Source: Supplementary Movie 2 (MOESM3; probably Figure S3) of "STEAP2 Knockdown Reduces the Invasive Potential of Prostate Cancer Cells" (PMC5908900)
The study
The authors lower the membrane protein STEAP2 with siRNA in two human prostate cancer cell lines, PC3 and LNCaP, and compare the cells with untreated and scrambled-siRNA controls in tests of growth, migration and invasion.

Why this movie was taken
It is the LNCaP migration (gap) assay with STEAP2 siRNA; a companion movie shows scrambled siRNA. Cells were seeded in IBIDI culture inserts and left to adhere for 48 h; removing the insert left a cell-free gap, which was followed with a JuLi microscope for about 96 h. Single panel, greyscale transmitted light; no fluorescent marker is described for this assay. The printed clock runs from 2016.09.19 11:20:29 to 2016.09.23 10:20:25, about 95 h; 96 frames, so about one per hour. There is no scale bar in the frames shown.

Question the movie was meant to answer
How do LNCaP cells treated with STEAP2 siRNA grow and move around the gap over four days, and what happens to the gap?

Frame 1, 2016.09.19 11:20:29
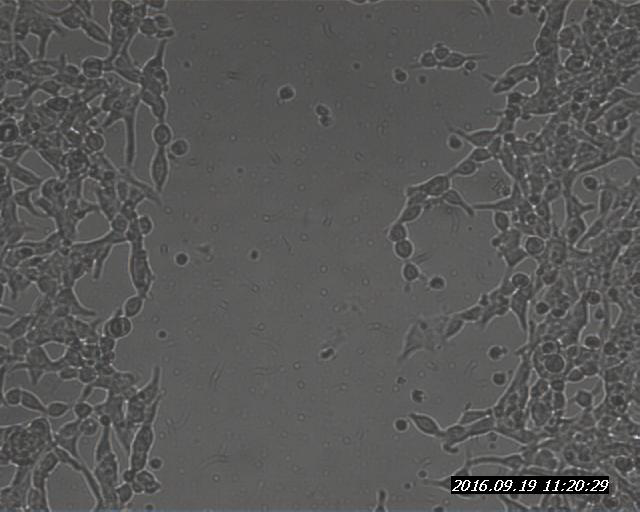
Two populations of LNCaP prostate cancer cells face each other across bare substrate, freed to enter it now that the insert is gone. LNCaP cells came from a lymph-node metastasis; they are known to attach weakly, divide slowly and clump rather than form a tight epithelial sheet. To advance, a cell must push out actin-driven protrusions, grip the substrate and pull its body forward, while division adds cells behind it. STEAP2, a membrane metalloreductase that reduces iron and copper, has been targeted with siRNA, and the assay asks how such cells fill the space. Knockdown itself is not visible here, and over four days the gap will reflect migration, proliferation and survival together.

At the start, the cells form a porous network of spindle-shaped bodies joined by thin processes, denser on the right bank. The left margin is fairly straight, as the insert wall would leave it; the right is ragged, with chains of cells reaching into the gap. One flat, thinly spread cell at the right margin resembles a cell extending a lamella, but a single frame cannot show movement. The few rounded cells in the gap are probably loosely attached or dying; some rounded cells within the banks could be in mitosis.

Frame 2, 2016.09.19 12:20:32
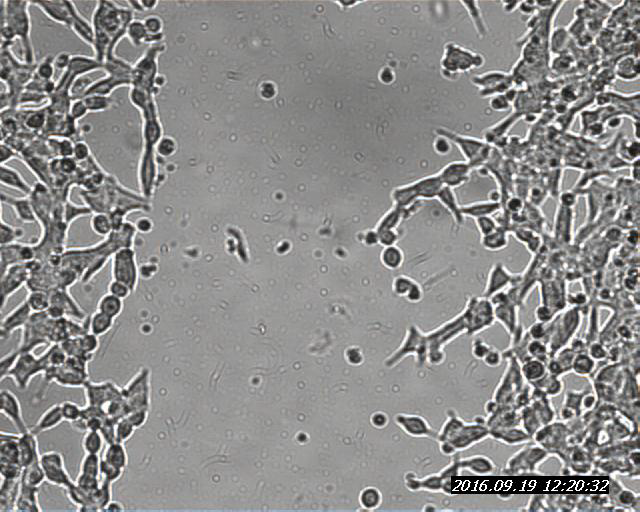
Over this first hour the LNCaP cells contract and rearrange rather than advance. The flat cell at the right margin has drawn its broad lamella into narrow, branched arms, so it is still holding the substrate but no longer leads with a wide sheet. The small group of cells beyond the upper right margin has pulled in its processes and become a compact clump. Along the right-hand chain, the links near the tip appear to have loosened, leaving a rounded cell and a comma-shaped pair. Bare spaces in the left network also look larger, consistent with cells tightening around a few anchor points.

Actomyosin tension probably outweighs weak adhesion here; disturbance from insert removal or handling could add to it, and a role for STEAP2 loss cannot be separated without the control. Both margins shift the same way, probably because the field moved, so this is not migration, and the gap has not clearly narrowed. Sharper focus exaggerates cell edges, but not these changes of shape.

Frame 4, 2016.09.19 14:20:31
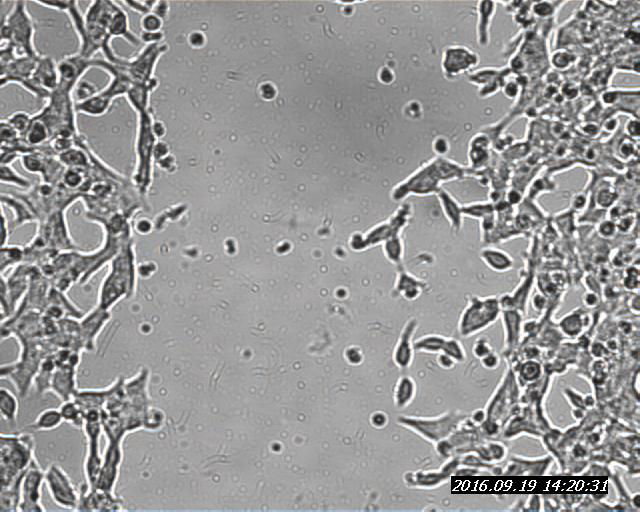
The LNCaP cells at the right front are switching from linked chains to loosely associated single cells, because the contacts joining them give way under tension. The middle arm parts first, its base recoiling into a compact body against the bank while the stranded tip resolves over the next hour into separate spindles. The upper chain also breaks, and one spindle cell comes free of the bank. What I read as one flat cell's branched arms therefore probably held several cells.

Detachment from neighbours is not loss of grip on the substrate. The rounded cell and comma-shaped pair beyond the upper chain have elongated and put out processes, so they were viable and are now re-adhering, and one cell there points into the gap. On the left, a beaded marginal chain flattens into a continuous strand around smoother-edged holes, consistent with respreading under tension. Neither bank has clearly advanced: these cells scatter locally, with little directed migration so far.

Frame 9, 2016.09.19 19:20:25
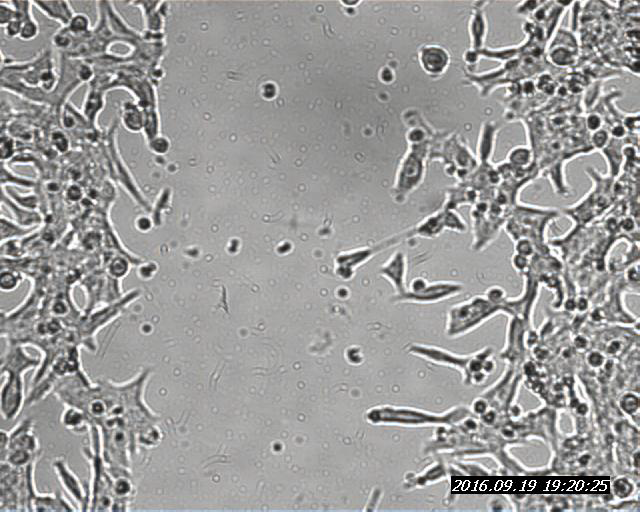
The LNCaP cells are now rebuilding links and probing the gap individually, while neither bank advances as a front. The stranded middle cells regain contact with the right bank; their leading cell then edges forward as the bridge behind it thins to a tether, suggesting that traction at its front pulls against an attached rear. Lower down, a pointed margin cell reaches the rounded body ahead within about an hour, then narrows into a rod that extends little further. The scattering I described was therefore partly reversible.

Adhesion is still unstable: two cells in the gap round up and later respread without an evident increase in number, arguing against division. The upper clump instead shifts gapward while staying compact, so it may be dislodged rather than crawling.

On the left, the marginal strand breaks and retracts, while cells behind it spread into several holes. Motility is thus partly spent closing internal spaces, whatever STEAP2's contribution.

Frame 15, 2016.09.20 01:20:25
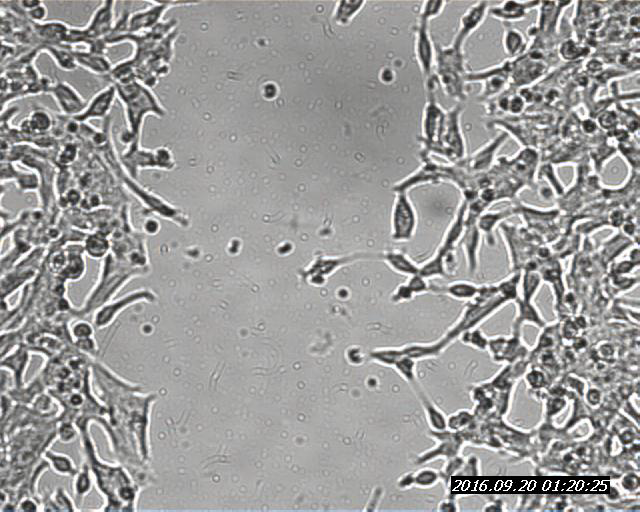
The LNCaP cells on the right are assembling into open chains that spread the population gapward without filling the space behind it. By the end, end-to-end spindles form a branched lattice around bare loops, suggesting that tension along strained contacts holds the network open.

Grip still fails locally. The lower rod-shaped cell, now apparently two, lets go of the bank and rounds into a small cluster. Within about two hours it is no longer there, while elongated cells appear nearer the bank and later join the lower chain; it probably respread, though hourly sampling leaves identity uncertain. The upper compact clump likewise seems to spread back at the bank, so dislodgement had not killed it.

The middle leader exchanges its tether for a neighbouring cell, briefly separates, then inches forward trailing a thin process. On the left, one slender marginal cell extends into the gap and a marginal protrusion resolves into a curved single cell, but that bank barely advances. The gap therefore narrows unevenly, mostly by rearrangement; I see no clear division.

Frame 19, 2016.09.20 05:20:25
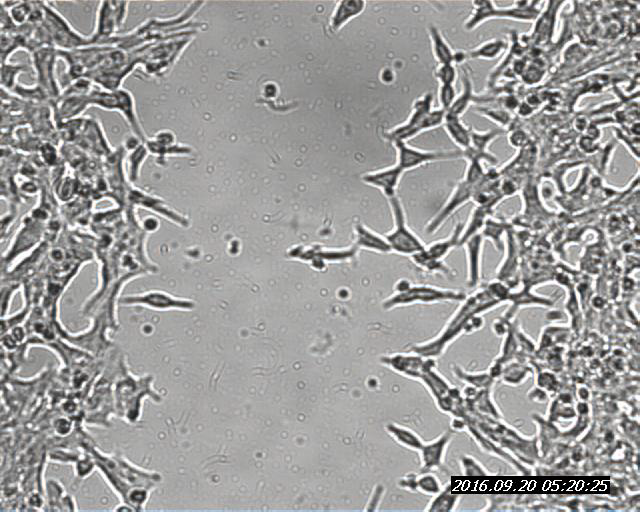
The LNCaP cells are changing partners while gaining ground in small steps, with spreading at one contact offset by recoil at another. On the upper right, the straight chain buckles into a zigzag of angular cells whose foremost corner lies farther into the gap; the oval cell hanging beside the loop spreads into a triangle and joins the middle group. The middle leader edges onward as its long tether shortens and other cells close up behind it.

The lower chain had just touched a small rounded body that had lain still in the gap for hours. Within an hour its tip recoils, and that body is gone from its place, probably dragged back on the tip. The thin tether below then fills into a thick strand. This suggests cell bodies moved along an existing link, and the tip regains only part of the lost ground.

On the left, the curved marginal cell shortens, then re-extends as a free bipolar spindle pointing across the gap: the clearest single-cell entry from this bank. The upper margin also fans forward, but the broad lower lamella collapses, probably from lost adhesion. Net narrowing remains modest and patchy.

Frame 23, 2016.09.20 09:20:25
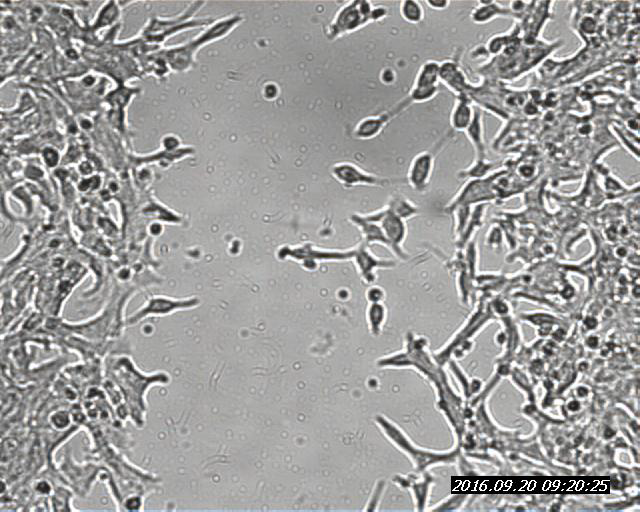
The LNCaP cells at the right front are scattering again, and this time contact failure releases whole groups into the gap. Within the first hour the upper lattice breaks into short spindles and pairs, probably because tension exceeds the strength of their cell-cell contacts. They stay elongated, and by the end several trail long, thin processes toward neighbours, so separation is again incomplete.

The middle leader parts from its followers, then rejoins them about two hours later as they spread toward it. The last bridge to the bank then gives way, leaving a small island with faint strands behind it, perhaps retraction fibres. The rod-like cells below let go, round up and partly respread beneath the island.

The lower chain's upper arm detaches from the tip, then reattaches farther back, keeping a loop open. On the left, one upper spindle extends into the gap, but the free bipolar cell merely flexes and respreads. Cells are dispersing more than the fronts are closing, and the scramble control is needed to tie this to STEAP2.

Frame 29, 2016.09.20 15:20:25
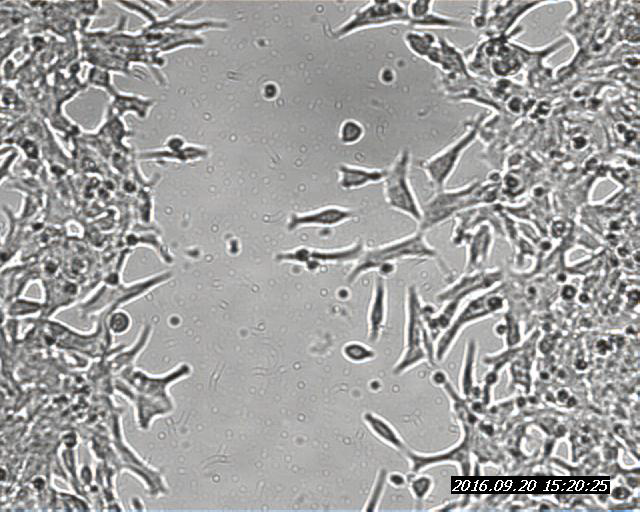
The LNCaP cells repair the broken middle bridge from both ends. The island's rear cell stretches bankward in line with the faint strands, while a bank cell extends toward it and another island cell meets them, restoring a branched connection by the end. This supports the retraction-fibre reading: such strands may have remained as an adhesive track. One spindle meanwhile separates from the island and draws nearly level with the leader, which gains little ground.

Elsewhere contacts fail. The upper tether holds for about five hours, then is lost within the final hour; its front cell rounds up and its anchors draw back toward the bank. The lower loop opens into separate spindles, and its former tip cell detaches and shortens to an oval.

Deep in the right bank, a large rounded cell briefly looks paired and then is no longer distinct, the best division candidate so far. On the left, the star-shaped cell reaches slightly farther, while the bipolar cell probably becomes the rounded body now at the margin, perhaps entering mitosis or losing grip.

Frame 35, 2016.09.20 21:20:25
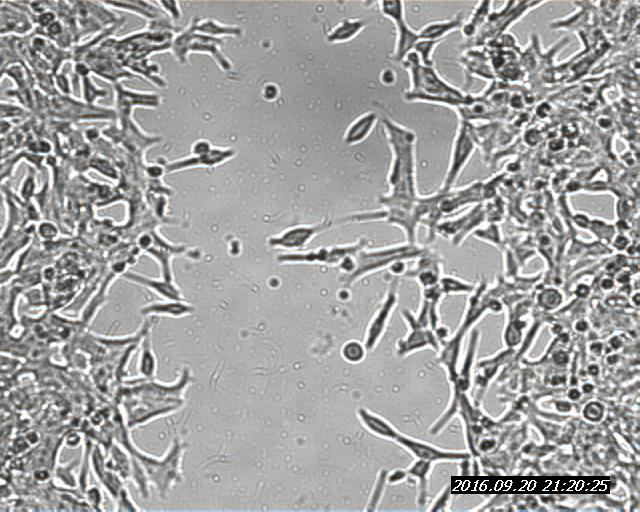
The LNCaP population now adds cells at its edge: the rounded cell on the left margin was in mitosis. Within an hour it becomes two-lobed, then stretches into a dumbbell, and about three hours after the start two small daughters lie apart and respread as spindles beside the bank. This is the first clear division, and it replaces my alternative of lost grip. By contrast, the isolated oval cell in the gap rounds up and is still round and undivided after about five hours, suggesting poor adhesion or a stalled mitosis.

On the right, the repaired middle bridge holds and recruits cells. One island cell withdraws to the tall cell, briefly rounds at its tip, then spreads along it. The spindle that had left the island creeps gapward, mostly in the last two hours, while a long thin tether still joins it to this group; the rod-like leader below it stays almost in place. The lower tip cell rejoins its strand, but an upper spindle detaches from its group.

The left upper spindle also extends gapward. Narrowing therefore mixes proliferation with small, reversible movements; one division says nothing about how STEAP2 loss affects its rate.

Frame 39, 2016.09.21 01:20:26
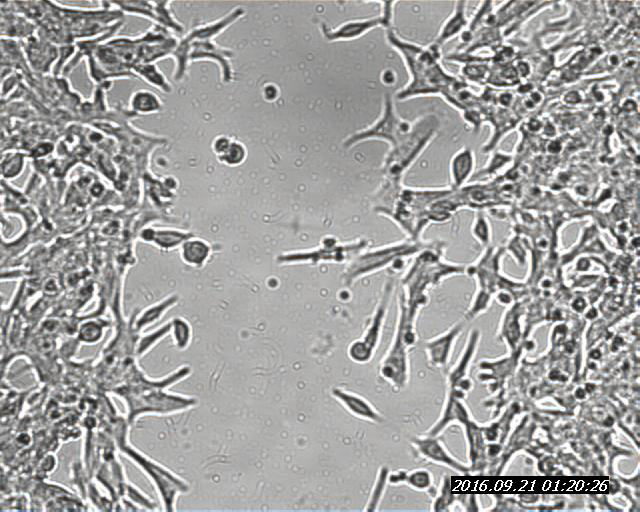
A single LNCaP cell crosses most of the gap ahead of it and meets the opposite bank: the first clear sustained migration. It is the spindle that had left the middle island, and it barely moves until its long tether to the right gives way within two hours; it then covers nearly a body length each hour, trailing a thin process. The rod-like leader beside it, still linked to the island, stays where it was. This suggests that rear attachment, not lack of motility, had been holding the spindle back, although release might also free a cell already under tension. A left-bank cell has reached out, and the migrating cell rounds up beside it, perhaps on contact or from weakened grip.

Other detached cells do not travel like this. The left upper spindle and its rounded companion part from the bank and contract into a compact pair, while the lower tip cell separates but stays bipolar and almost stationary. The undivided round cell becomes joined to, or overlapped by, a neighbouring spindle. Higher up, the free oval cell spreads onto the tall cell.

On the left, a marginal strand opens, exposing a hole to the gap, so one cell's crossing is not front closure.

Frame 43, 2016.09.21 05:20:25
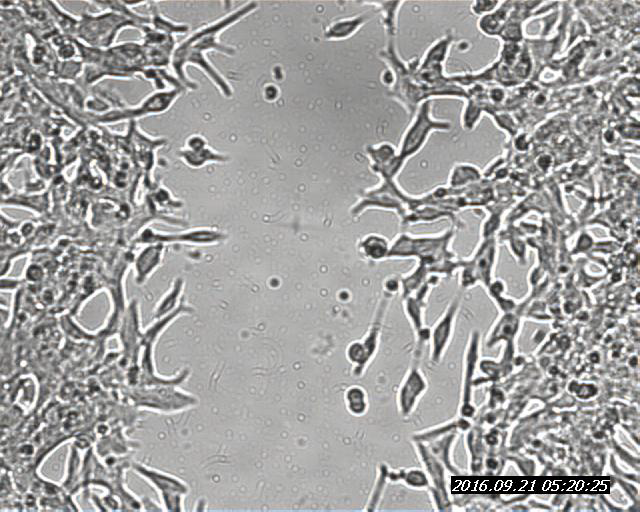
The free bipolar LNCaP cell in the lower gap enters division, showing that a cell detached from its neighbours can still cycle. It shortens within an hour, is round by two hours and two-lobed by three; the lobes remain together, so cytokinesis is probably late, with respreading still to come.

The middle of the gap reopens as the remaining island fails. Its rod-like front holds for about two hours, makes a link to the bank, then is replaced within an hour by a rounded cell against the right margin, consistent with lost front grip and recoil along the rear contact. Below, the tall strand parts into separate spindles joined by faint threads, probably retraction fibres.

At the left bank, the crossing cell respreads and appears to join the margin while its partner elongates past it into the gap, favouring contact or temporary loss of grip over mitosis, though the two could have swapped places. The compact pair above shifts bankward and puts out a process. Migration thus gains and loses ground here, without net closure.

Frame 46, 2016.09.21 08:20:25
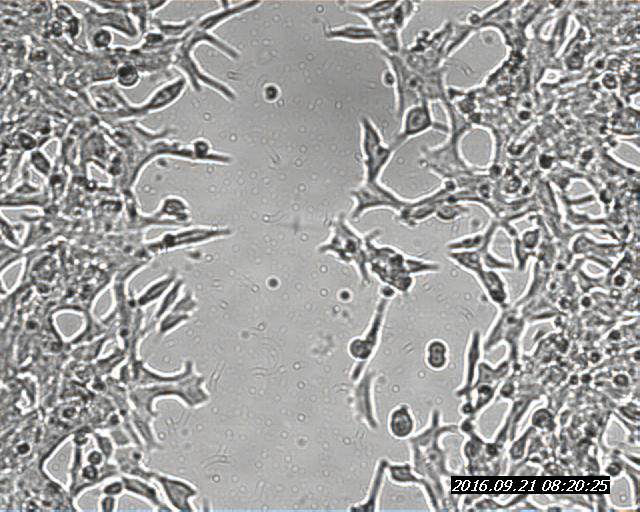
The LNCaP population is now dividing inside the gap while its contacts keep failing. The spindle cell stranded near the right margin rounds within an hour, becomes a clear dumbbell by two hours, and then its two lobes sit pressed together, so separation is probably still being completed. The earlier dividing cell below stays two-lobed for another hour and then gives way to thin, flat strands, consistent with its daughters respreading, though I cannot separate them. The neighbouring diamond-shaped cell also rounds up, either entering mitosis or losing grip.

The middle group tears off the right bank within the first hour and recoils into a rough-edged clump. Its upward tether holds for about two hours before parting, and its lower arm is then drawn in, as contractile tension on weak adhesions would do.

Elsewhere links re-form: the compact left pair rejoins its bank within an hour, and a lower left protrusion fans slightly forward. Division adds cells, but this gap edge becomes more fragmented.

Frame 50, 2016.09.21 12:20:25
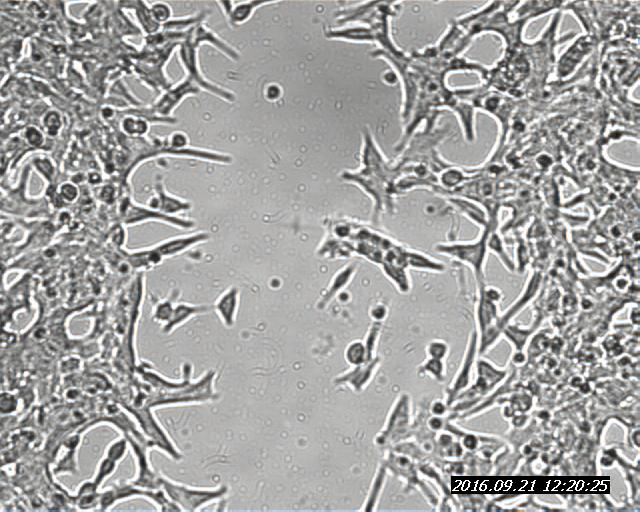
The LNCaP cell in mitosis near the right margin finally separates into two daughters. Its lobes stay pressed together for about three more hours, then part within the last hour, the lower daughter already putting out processes while the upper stays round. Slow separation probably reflects weak traction, since daughters commonly pull apart as they respread. Just behind the upper left margin, a second cell appears as a tight two-lobed body in the final hour, a probable division within the bank. The rounded diamond-shaped cell flattens within an hour without evident division, favouring temporary loss of grip over mitosis.

Recoil of the torn middle clump is also reversible: it lengthens over two hours and later sheds a spindle, while its tip points toward an outstretched bank cell without clearly joining it. Beneath it, the stranded chain briefly reaches the lower group, then loses that link and shortens.

On the left, one cell leaves its small group, moves gapward within two hours, and then stalls as a triangle. The bank behind hardly follows, and the rod-like cell above pulls back. Single cells disperse and multiply, but the gap stays open.

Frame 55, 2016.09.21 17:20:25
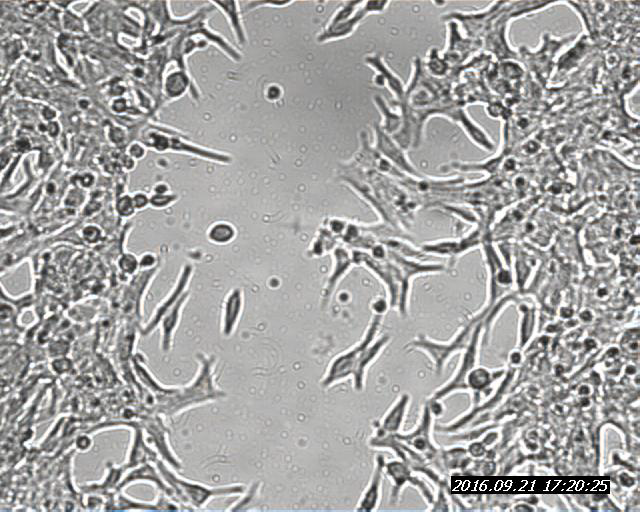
The LNCaP cells on the right are now repairing their margin, as respreading and new contacts bring stranded cells back into the bank's network. The two newborn daughters flatten within about three hours; the rearward one merges with a marginal strand an hour later, and its sister remains outermost in a branched arm reaching into the gap. Division here has thus supplied cells that bridge to the edge. The torn middle clump spreads and regains a link to the bank within about two hours, then appears to contact both the fanned-out group above and the stranded chain below.

The left bank instead sheds cells. Its rod-like marginal cell pulls free within two hours, drifts slightly gapward as a spindle, then rounds in the final hour, either entering mitosis or losing grip. Below, the triangular cell becomes bipolar and stays nearly stationary, while its former neighbours elongate side by side.

Behind the upper left margin, the two-lobed cell is replaced within an hour by thin strands lying side by side, consistent with daughters respreading. Other large round cells near both margins are only mitotic candidates. The gap narrows patchily on the right, mostly by reattachment.

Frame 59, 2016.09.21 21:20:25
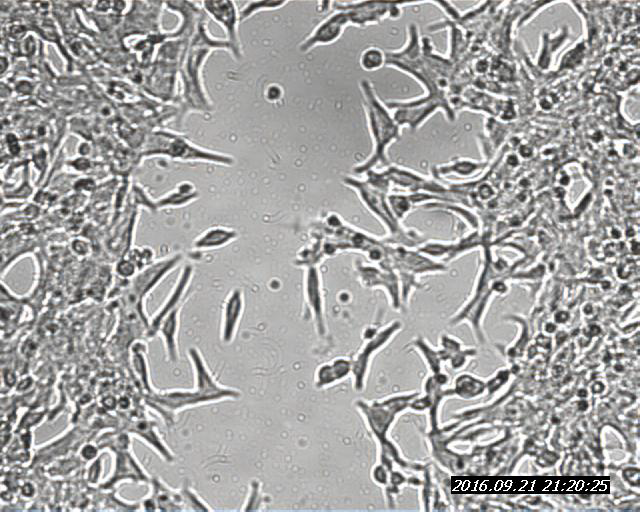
The LNCaP cells are dividing within links that contraction keeps breaking. In the stranded group below the middle clump, one spindle becomes round by the third hour and two-lobed an hour later, so cytokinesis is probably under way. The large round cell near the right margin looks two-lobed within an hour and then spreads along its strand, a probable division. In the fanned group above, two rounded bodies appear side by side by the third hour and flatten by the next, either another division or two cells losing grip.

The bridge formed by the earlier newborn daughters fails: the upper strand parts by the third hour, leaving a forked end, while the lower side recoils into a rounded body that then turns ragged, either blebbing or respreading. At the lower left, a cell joined to a spindle in the gap loses that link within an hour and collapses into a blebbed mass; spread cells occupy its place two hours later, so the collapse was probably survived. The lower chain contracts into rounded cells and respreads as a branched strand.

On the left, the detached round cell becomes a spindle without dividing, favouring temporary loss of grip over mitosis. Neither bank advances appreciably.

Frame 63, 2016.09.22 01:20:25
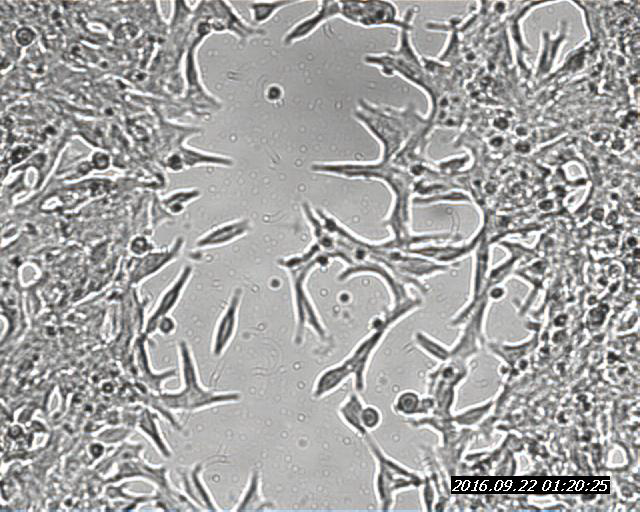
The LNCaP cells on the right rebuild their network by respreading, turning stranded groups back into an open lattice. The ragged body I left as blebbing or respreading elongates within an hour, branches, and by the end joins the strand hanging above it. It was therefore viable, and its recoil was reversible. The two-lobed cell flattens within an hour as its group regains contact with the middle clump. That fits a completed division, but I cannot separate two daughters.

Above, a thin process lengthens gapward over about three hours and then slows, while the group behind it fans into a ragged lamella. The oblique cell below briefly rounds, then becomes an upright bridge to the clump, and the round cell higher up respreads without evident division.

Grip still fails in the lower chain: its arm parts, leaving two round cells, either recoiled or entering mitosis. On the left, one spindle rounds and stays undivided, and the free cells hardly travel. The gap narrows only locally, through protrusions.

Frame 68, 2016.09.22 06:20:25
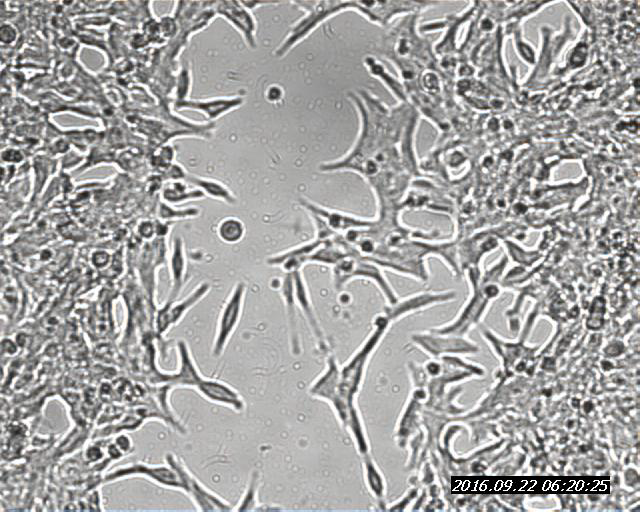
The LNCaP cells are adding one probable division while respreading turns thin arms on the right into a wider sheet. Of the two round cells I left as recoiled or mitotic, the one nearer the right bank becomes two-lobed within an hour, then flattens ragged-edged over the next two, consistent with daughters respreading. The other flattens into the lower chain without evident division, favouring earlier loss of grip. That chain becomes a continuous string whose upper end stretches toward the bank without clearly joining it.

Above, the long gapward process holds its position while lamella fills the angle behind it, suggesting that its tip acts as an anchor. The column beside the lower loop instead frays and parts into separate spindles, so contact failure continues.

On the upper left, the bank's long gapward process is lost within an hour as its cell rounds; two rounded bodies follow, either a division or a cell beside its rounded neighbour, and within two more hours a shorter spindle reaches out again. Below, a cell body appears to move into a marginal protrusion. One free spindle rounds up abruptly in the final hour, entering mitosis or losing grip. The gap narrows mainly by spreading, not by travelling cells.

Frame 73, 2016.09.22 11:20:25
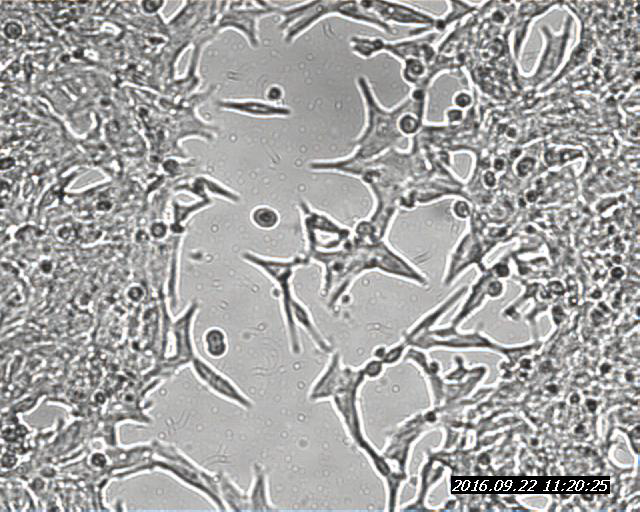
Two free LNCaP cells are now in mitosis in the open gap, so detachment still does not prevent entry into division. The abruptly rounded cell becomes two-lobed within an hour, settling my alternative in favour of mitosis, and stays two-lobed for about two more. It then shortens to a single oval and ends as one nearly round body about as wide as before it furrowed. That favours a furrow that regressed, though overlapping daughters remain possible at hourly sampling. The spindle below goes from elongated to dumbbell within one hour, then its lobes stay pressed together for three more, probably awaiting traction as they respread.

On the right, tension is redistributed. The middle clump loses its broad link to the bank within about three hours and recoils to a pointed tip. The lower chain instead completes the bank contact it was reaching for, then tightens into a beaded strand with rounded bodies, either contracted cells or a division.

On the left, the upper gapward cell pulls free within two hours and moves out as a spindle, slowing afterwards. Cells are added and released into the gap, but the banks still do not close it.

